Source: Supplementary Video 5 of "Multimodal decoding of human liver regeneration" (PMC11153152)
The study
The authors profile human livers with acute liver failure and use mice given an overdose of acetaminophen (APAP), which injures the liver, to study how hepatocytes respond to injury and how the tissue regenerates. Part of the work is live imaging of the exposed liver in anaesthetised mice.

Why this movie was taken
It is one of two films of the earlier phase, starting 24 hours after APAP (350 mg/kg in the imaging methods). The mouse is a Hep;tdTomato reporter: AAV8-TBG-Cre switches on cytoplasmic tdTomato (red) in hepatocytes only, so other cells and empty space are not labelled. Single-colour multiphoton imaging, 20x water objective; the methods describe fields chosen around a central vein, but no vein is labelled in the frames. One panel. The printed clock (apparently h:min:s) runs from 0:00:00 to about 2:29:26, counted from the start of the film. Frame interval, and whether frames are single planes or projections, are not stated for this movie. Scale bar 30 µm.

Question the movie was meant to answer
What happens to the labelled hepatocytes in this field over time, from 24 hours after APAP, and where?

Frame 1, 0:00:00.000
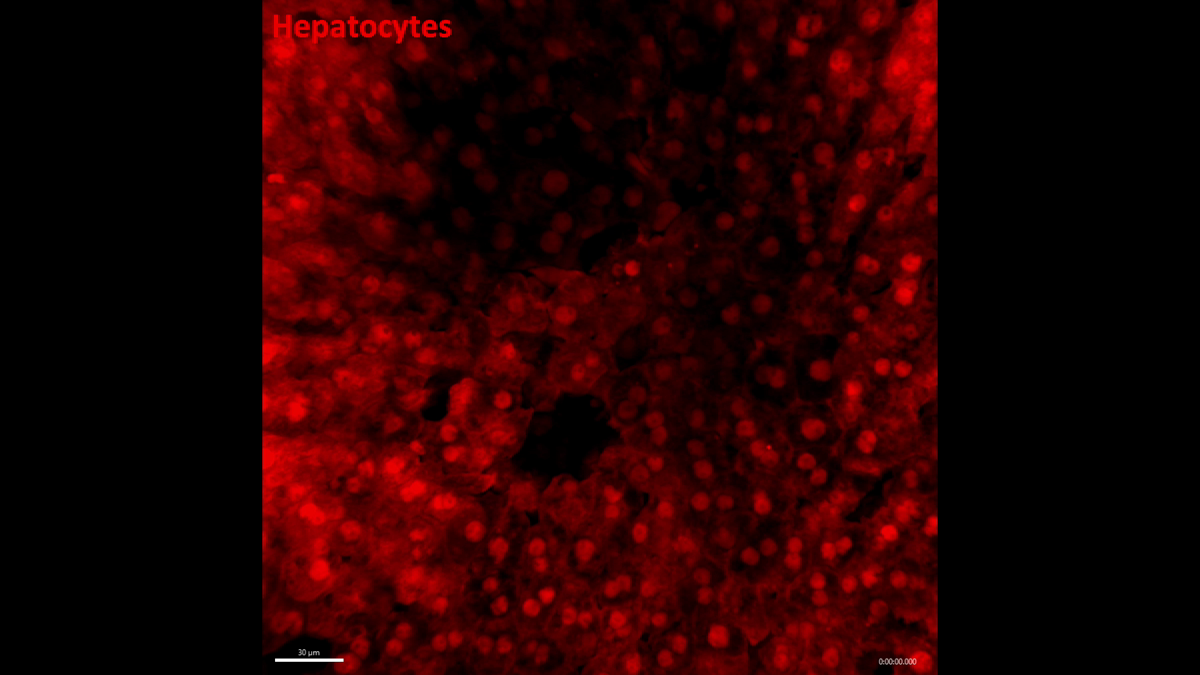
The liver is built of plates of hepatocytes, one or two cells thick, separated by blood-carrying sinusoids that drain to a central vein. Hepatocytes near that vein are rich in CYP2E1, which converts acetaminophen into reactive NAPQI. After an overdose, NAPQI exhausts glutathione, damages mitochondria and kills these cells by necrosis, while periportal hepatocytes largely survive. Those survivors must later restore the tissue, and this film asks what hepatocytes are doing 24 hours in, when injury is well established.

The tissue already looks unevenly injured. Hepatocytes along the flanks keep strong cytoplasmic tdTomato and form dense, continuous tissue. Across the middle, the cytoplasm is faint and cell borders are hard to trace, yet round nuclei, some paired as in binucleate hepatocytes, still stand out. Soluble tdTomato probably leaked from cells with failing membranes, leaving a residue in or around the nuclei, so many of these may be dying or dead. Weaker expression or uneven imaging depth could also dim this region, and one frame cannot establish death.

An unlabelled gap about 40 µm wide lies beside the brighter hepatocytes; it could be a vessel lumen, possibly the central vein, or space left by lost cells. Smaller dark clefts may be sinusoids or further losses.

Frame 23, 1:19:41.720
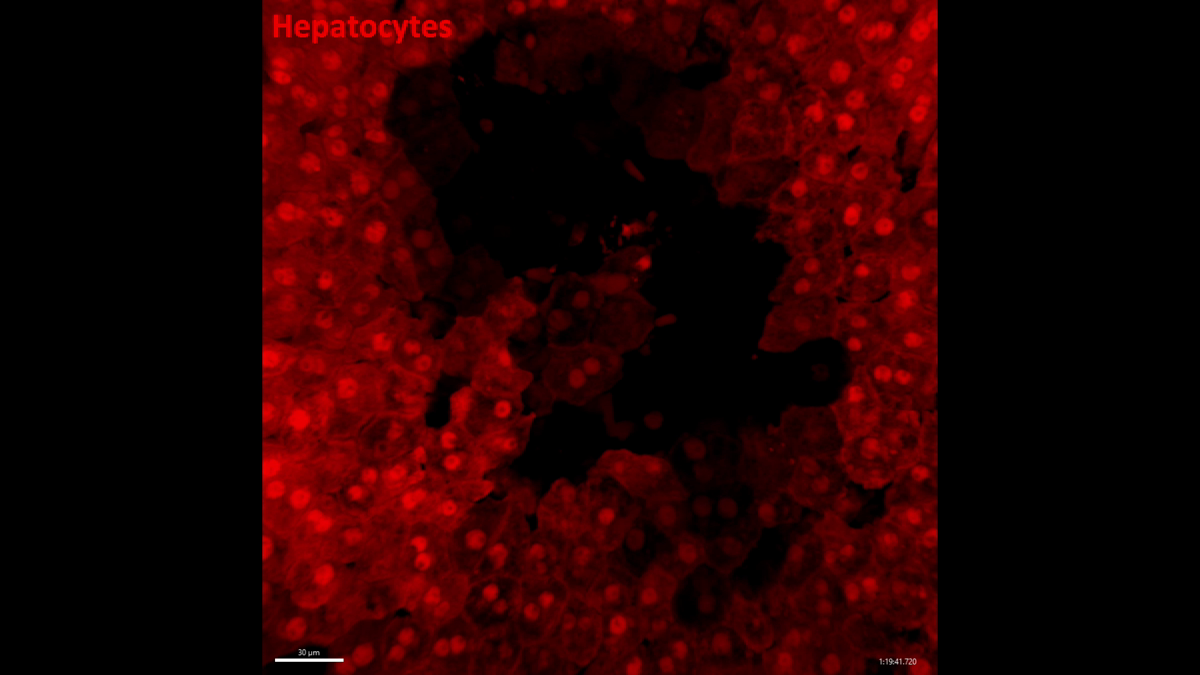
Hepatocytes in the pale zone are now being lost, and the injury is opening into a wound. Nuclei that stood out there fade along with the remaining cytoplasm. Clear empty patches appear by about 30 minutes, and by 1:20 they have joined into a ragged unlabelled area of roughly 14,000 µm². Some cells hold out longer: one faint, rounded hepatocyte at the edge near the right flank is still visible at 1:00 and gone by 1:10. This supports the earlier suspicion that many pale cells were dying, probably as necrotic membranes failed and soluble tdTomato escaped. Unlabelled corpses may still occupy the space.

Loss is selective: an island including a binucleate hepatocyte survives between the new wound and the original gap, which barely changes. Bright fragments inside the wound are probably cell debris. Bordering hepatocytes now show crisp outlines but no net closure, while further pale patches appear below the wound. The flanks also sharpened and brightened, so a depth shift may exaggerate the loss.

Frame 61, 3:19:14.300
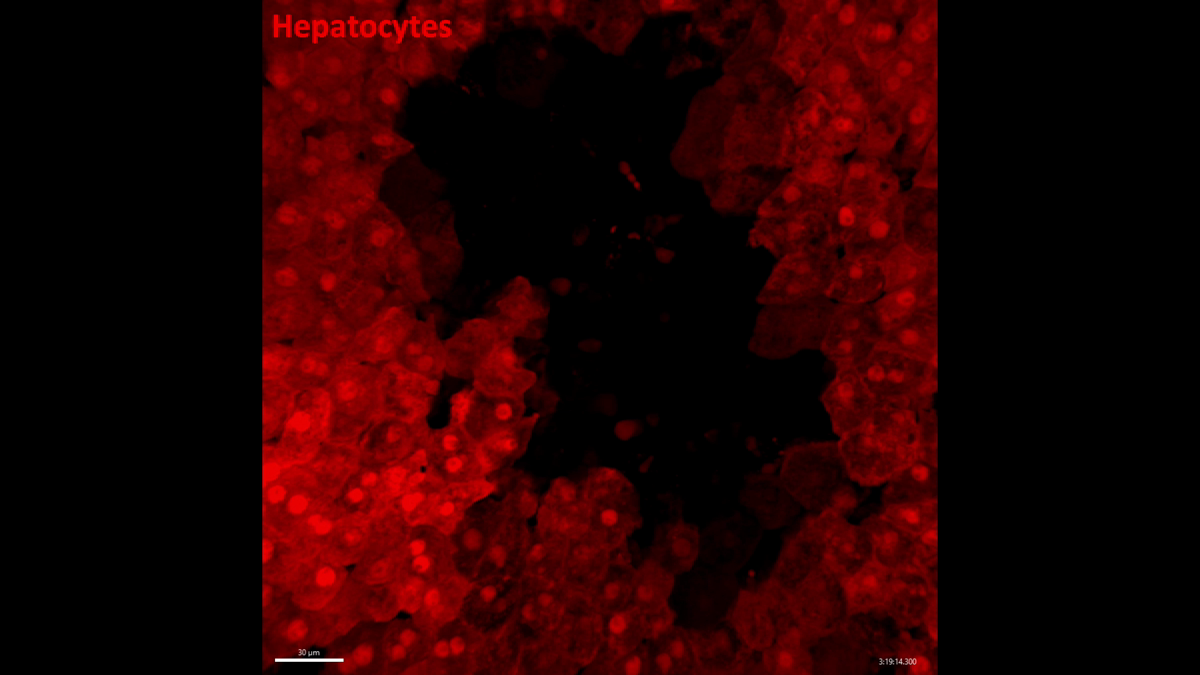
Hepatocyte death spreads into the cells that had been holding out. The wound opens into the original gap by 2:00 and is one unlabelled area over 200 µm long by 3:00. The island I called surviving was only delayed: its binucleate hepatocyte keeps both nuclei to 2:29, is a ghost by 2:40 and has gone by 2:49. Island cells disappear in place, one with dark cytoplasm around persisting nuclei and another fading more evenly, which fits failing membranes leaking tdTomato better than migration.

Loss also takes a brighter hepatocyte on the lower margin between 1:40 and 1:50, and then many of the pale cells beyond it. Focus and brightness shift slightly across the field between 2:29 and 2:39, but the flank beside the island keeps its cells and nuclei and the lost cells do not return, so this alone cannot explain the loss.

Small rounded bodies left in the wound are probably cell remnants, or phagocytes that took up tdTomato. Bordering hepatocytes largely hold position, with no net closure. Several dim edge cells now look uniform, their nuclei indistinct, and may be failing too.

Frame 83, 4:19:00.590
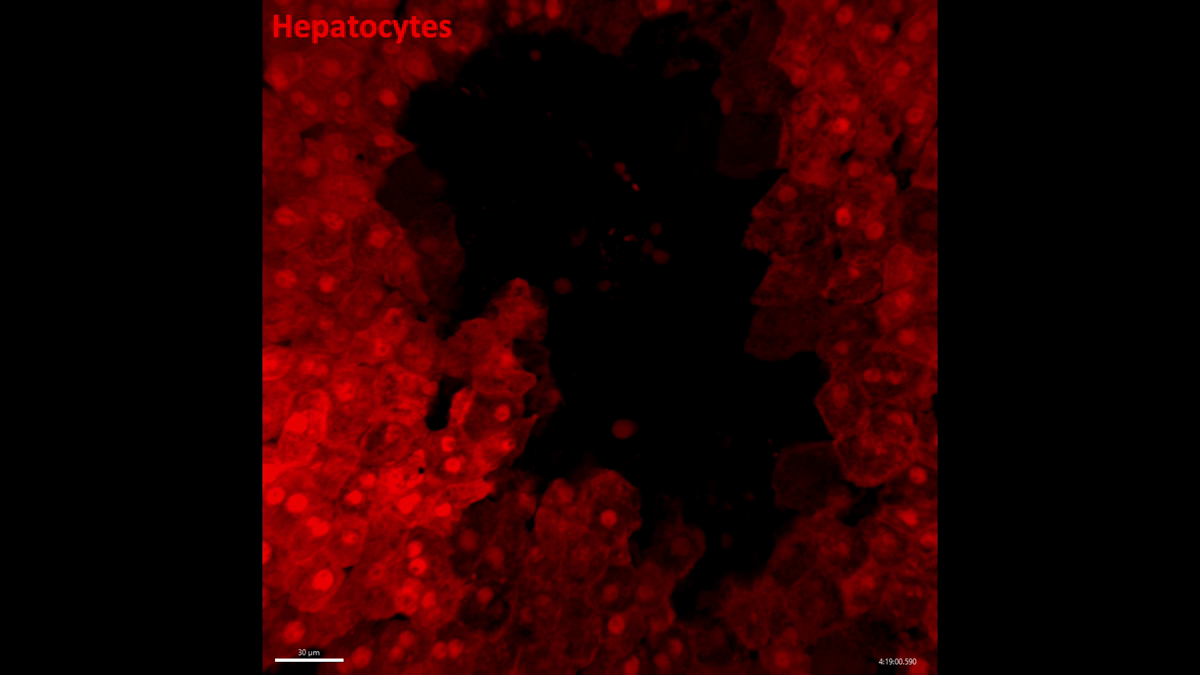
Death now advances through the dim edge hepatocytes suspected earlier, supporting the idea that an evenly pale cell without a distinct nucleus is already failing. On the upper right flank, a cluster of such cells keeps its outlines to 4:09 with only modest fading. By 4:19 its outer cells are almost gone and one inner cell is a faint, angular ghost. They disappear in place without first shrinking; instead their free edge creeps a few micrometres into the wound and becomes smoother, so the cells probably swelled or relaxed before their membranes gave way, as in necrosis. On the lower margin, a pale hepatocyte is lost by 3:39, and two neighbours follow by 3:49 and 4:09.

Fate still differs between neighbours. Similarly dim cells on the opposite flank persist, and brighter hepatocytes just behind the lost cluster keep their nuclei and positions, which argues against general bleaching. None spreads far enough to close the wound. Inside it, one large rounded remnant stays put while smaller bodies appear, fade or shift. Some may be moving phagocytes carrying tdTomato, but nothing here labels immune cells.

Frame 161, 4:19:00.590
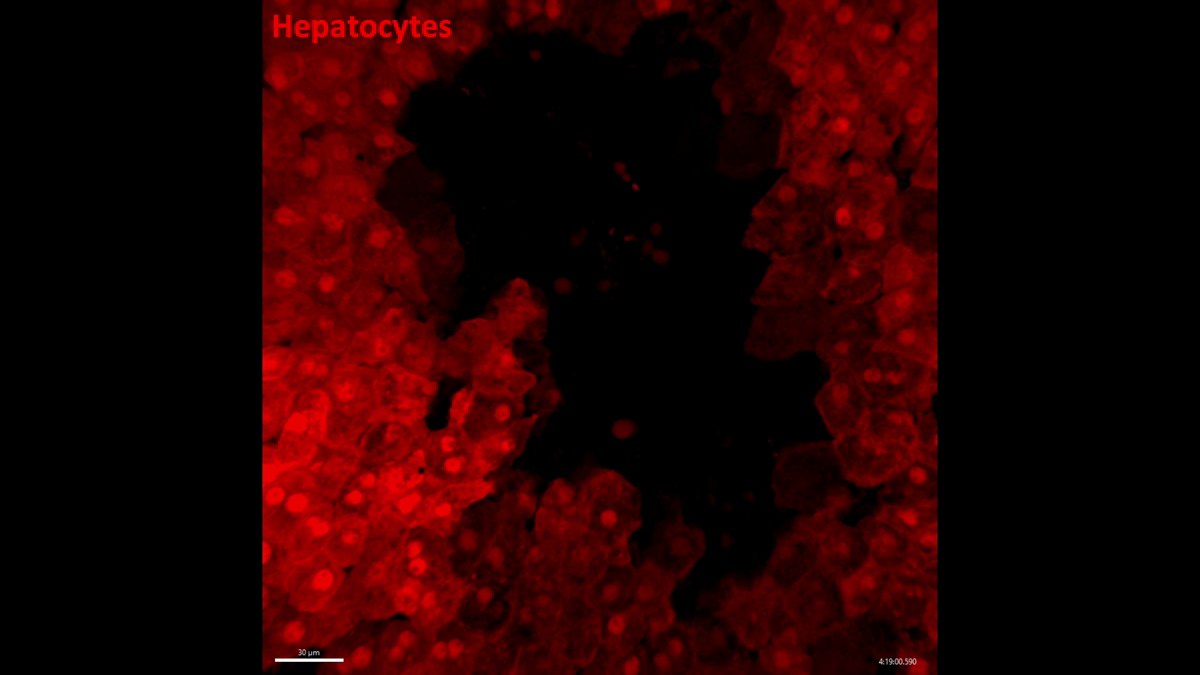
No new biological time has passed: the footage restarts and returns to the same 4:19 endpoint. The pale hepatocytes back in the middle at 0:40 are the earlier tissue shown again, not regeneration, and their second disappearance is not a new wave of death.

The replay does refine how edge cells fail. In the upper right cluster, hepatocytes have distinct nuclei at 0:40. By 2:00 their cytoplasm is brighter and more even, and the nuclei are blurred. The cells behind brighten too, which points partly to a change of depth or illumination. From about 2:29 the cluster dims relative to those survivors, yet it holds its outlines to 4:09 and collapses by 4:19. A compromised state of an hour or more before rapid loss of tdTomato fits mitochondrial and energy failure ending in membrane rupture, though neither is labelled.

Many bright flank hepatocytes also lose nuclear contrast after 0:40 yet persist, so an indistinct nucleus alone is a weak sign of death; dimming relative to neighbours is a better one.

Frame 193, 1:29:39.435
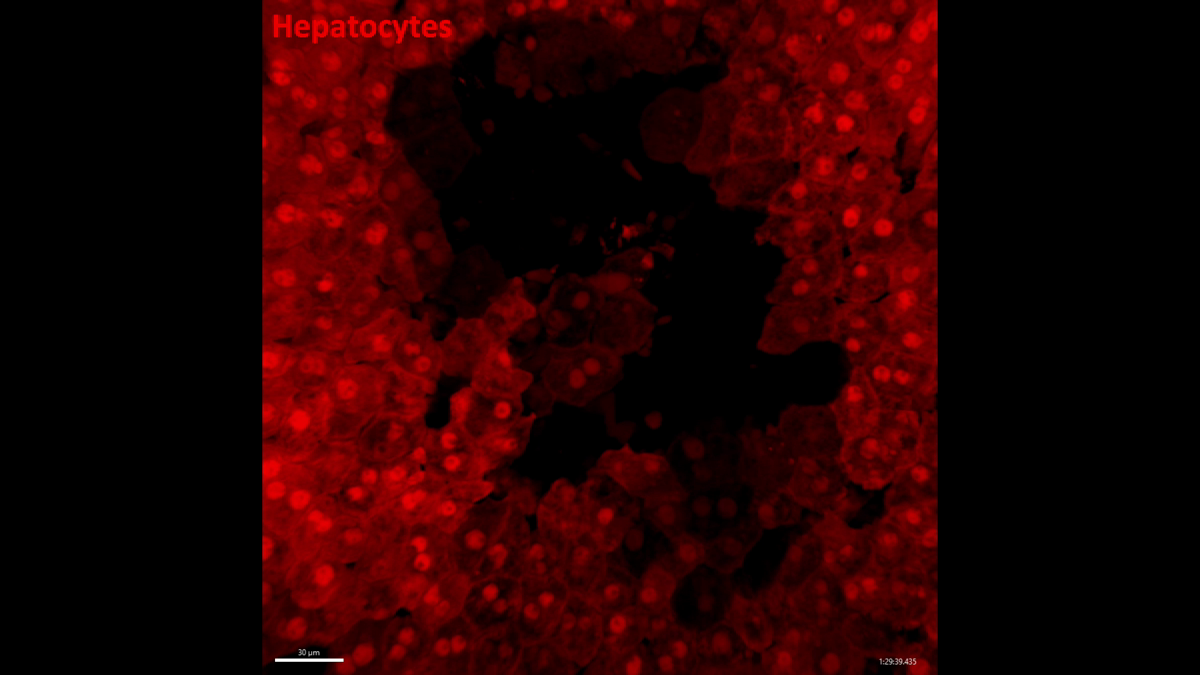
No new biological time passes: the film restarts once more and runs again to 1:30, so the cells refilling the wound are not regeneration.

This pass shows that some hepatocytes die in stages, cytoplasm first. A binucleate hepatocyte near the lower margin has ordinary cytoplasm at the start. By 0:40 its cytoplasm is dark around two distinct nuclei, which are only faint by 1:30. On the right flank, a cell with already dark cytoplasm keeps its nucleus past 0:40, leaves a faint remnant at 1:20 and is gone by 1:30, while adjacent hepatocytes stay visible. Its neighbours preserve its rounded outline as an empty bay and do not move in.

Probably a failing plasma membrane releases soluble tdTomato quickly, while protein held in the nucleus escapes later or is lost as the nucleus breaks down. The evenly pale edge cells lost later may instead leak more gradually.

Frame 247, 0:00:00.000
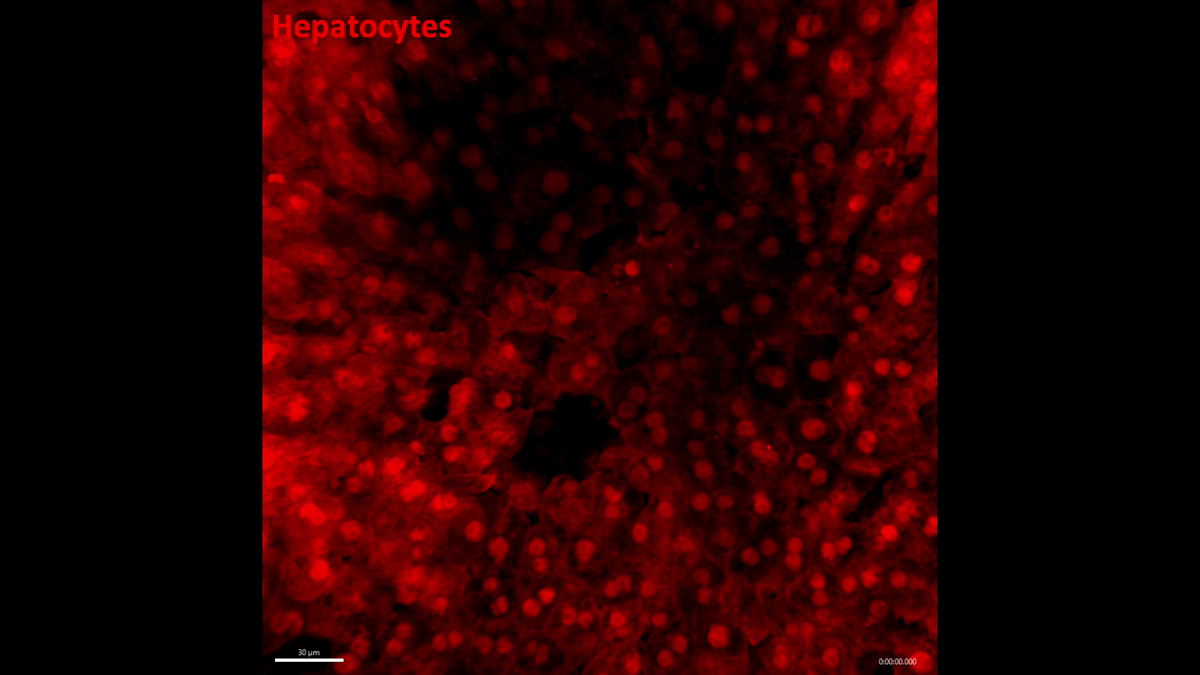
No new biological time passes: the film runs to at least 3:59, then restarts, so the full tissue at 0:00 is the starting state, not repair.

This pass suggests the hepatocytes may swell before they rupture. At 1:30 a very pale cell at the tip of the upper right cluster is rounded out into the wound; it is dimmer at 1:40 and gone by 1:50. The cells behind it look smoother from 2:39, but the tissue sharpens less there at that moment, so a depth shift probably contributes. Their free edge moves more steadily, advancing about 3 to 7 µm into the wound between 2:20 and 3:59, of which the tissue's own drift explains about 1 µm. Loss of volume control when ATP fails would explain this, and it fits oncotic necrosis, the known end of acetaminophen-injured hepatocytes (PMC11381522), better than the shrinkage of apoptosis. Spreading into freed space would look similar.

The opposite flank is also losing cells: pale hepatocytes go by 1:50, 2:20 and 2:40, leaving a dim pair.

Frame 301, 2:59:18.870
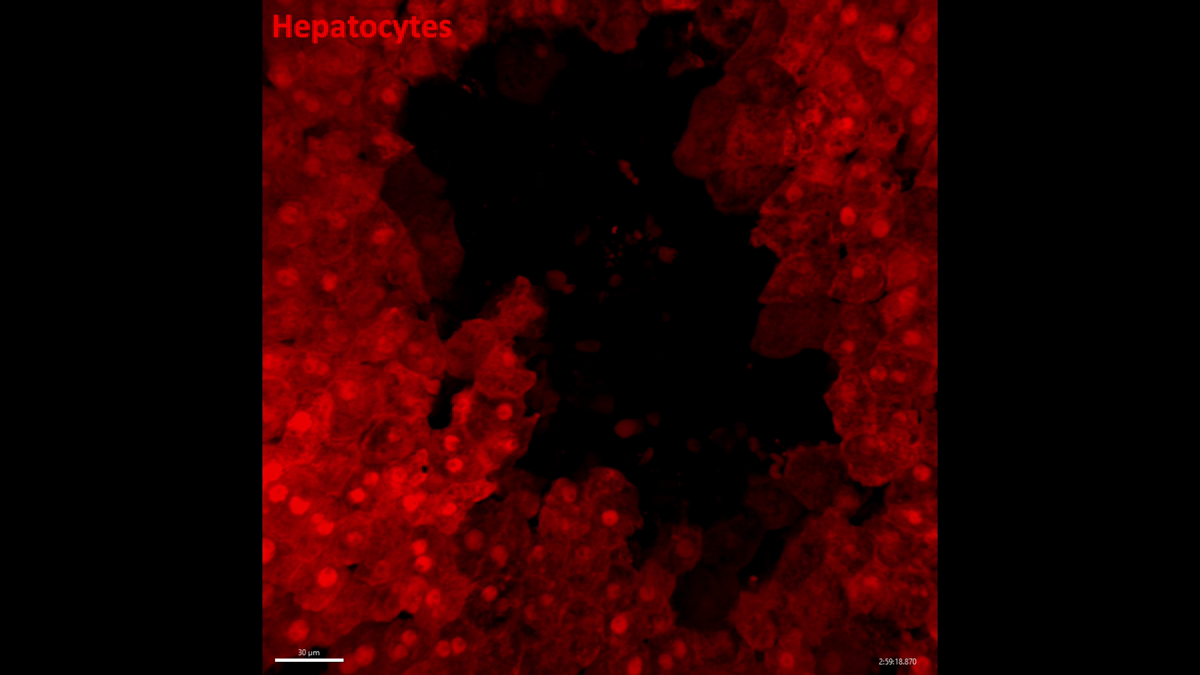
No new biological time passes; the film runs again to 2:59, ending in the same merged wound.

Death seems to pass from the wound edge inward in places. On the right flank, an outlined hepatocyte with dim cytoplasm is a uniform, rounded ghost at 1:00 and gone by 1:10. The cell beside its lower edge still has a nucleus at 1:00, looks smooth by 1:50 and has dimmed by about a quarter at 2:59 with its outline intact. The next one up keeps its nucleus until about 1:50, then it too blurs. Contents released by dying neighbours could injure survivors, but graded CYP2E1 activity could set the same sequence.

One cell may die differently. Above the island, two small, bright nuclei sit inside an outlined hepatocyte to 0:50 and give way to one compact oval by 1:00. The oval is about the size of one nucleus, so one nucleus may have emptied while the other stayed. Nuclear condensation is also possible. Bright fragments already lined this cell's edge while both nuclei were intact, so they came from elsewhere, perhaps earlier debris or phagocytes carrying tdTomato.

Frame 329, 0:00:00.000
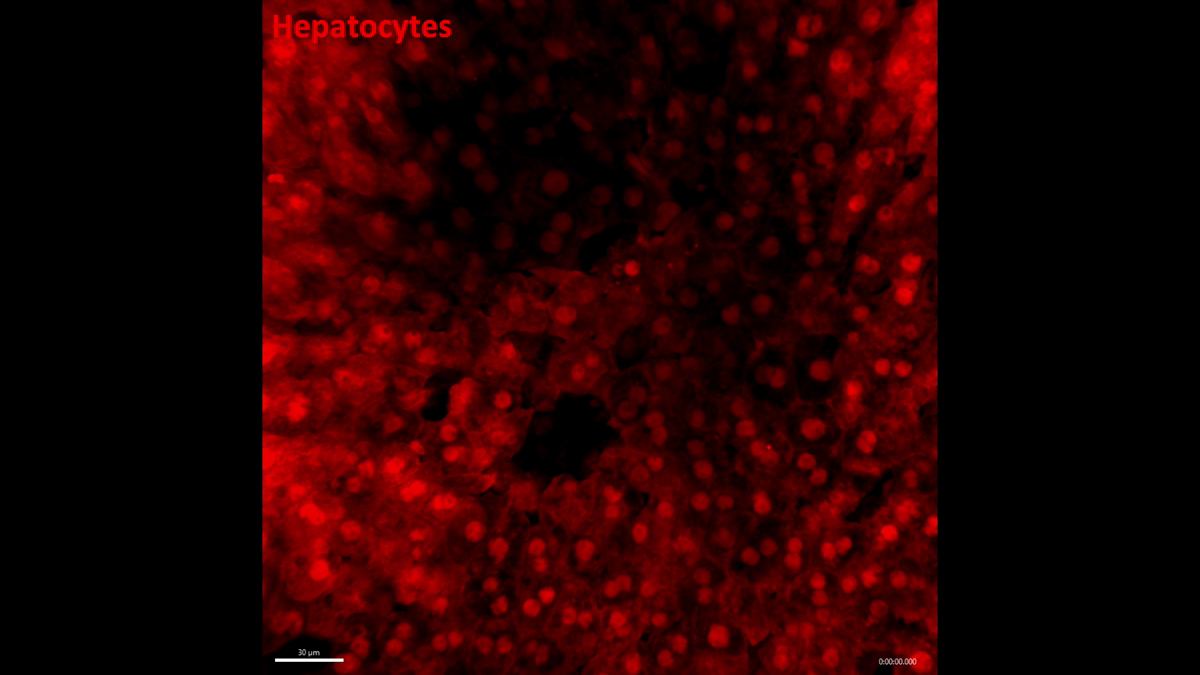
No new biological time passes: the film runs to 4:19 and restarts, so the intact field at 0:00 is the starting tissue, not regeneration.

Along the lower margin, how damaged a hepatocyte already is predicts its loss better than its place at the wound edge. One very pale cell, set back from the main wound, still has its outline at 3:29 and is gone at 3:39. The other is an empty outline at 3:39 and gone by 3:49. Their neighbour, nearer the open space, lingers as a ghost at 3:59 and is gone by 4:09, while the next cell has dimmed but persists. A hepatocyte beside them keeps its nucleus throughout, although the space next to it empties. This weakens my edge-inward reading: each cell probably ruptures once its own mitochondrial injury exceeds its reserves, though signals from dying neighbours may still contribute.

The failing state can also last. On the right flank, the smooth, dim cell seen at 2:59 still holds its shape at 4:19.

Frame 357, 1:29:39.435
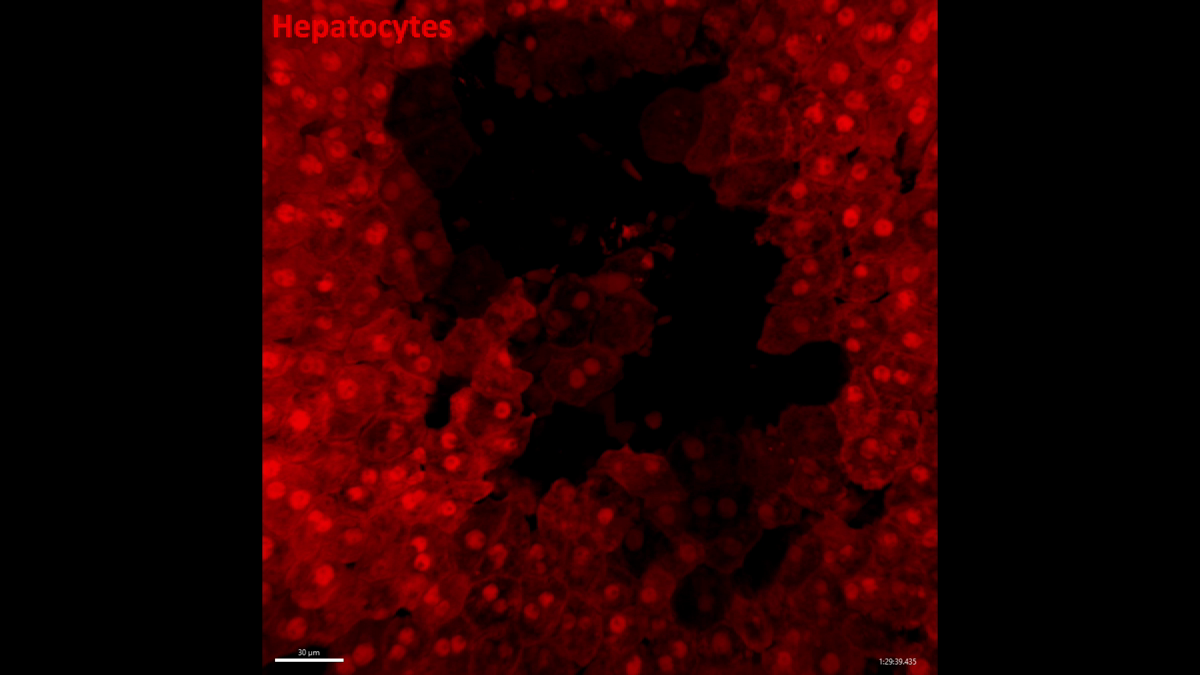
No new biological time passes, but the first 20 minutes show that two hepatocytes about 55 to 60 µm apart along the right flank fail in opposite orders. The one that leaves the empty bay already has dark cytoplasm at 0:00 and keeps its nucleus longest. Further up the same edge, with surviving cells between, the other starts with a distinct nucleus that is a crescent by 0:20. It has no visible nucleus by 0:40, when a rounded outline still holds faint tdTomato; that outline lasts to 1:00 and is gone by 1:10. The cytoplasm-first sequence I described is therefore not universal, although the bay cell's binucleate neighbour on the wound side follows it: dark cytoplasm at 0:00, nuclei lost between 0:20 and 0:40. Probably rapid membrane leakage empties these cells, while the other releases its nuclear protein before its boundary gives way.

Loss also begins before open space appears, because several central nuclei fade by 0:20. There, two small bright bodies appear by 0:10, persist at 0:20 and are gone by 0:50. They could be condensed nuclei or phagocytes carrying tdTomato.

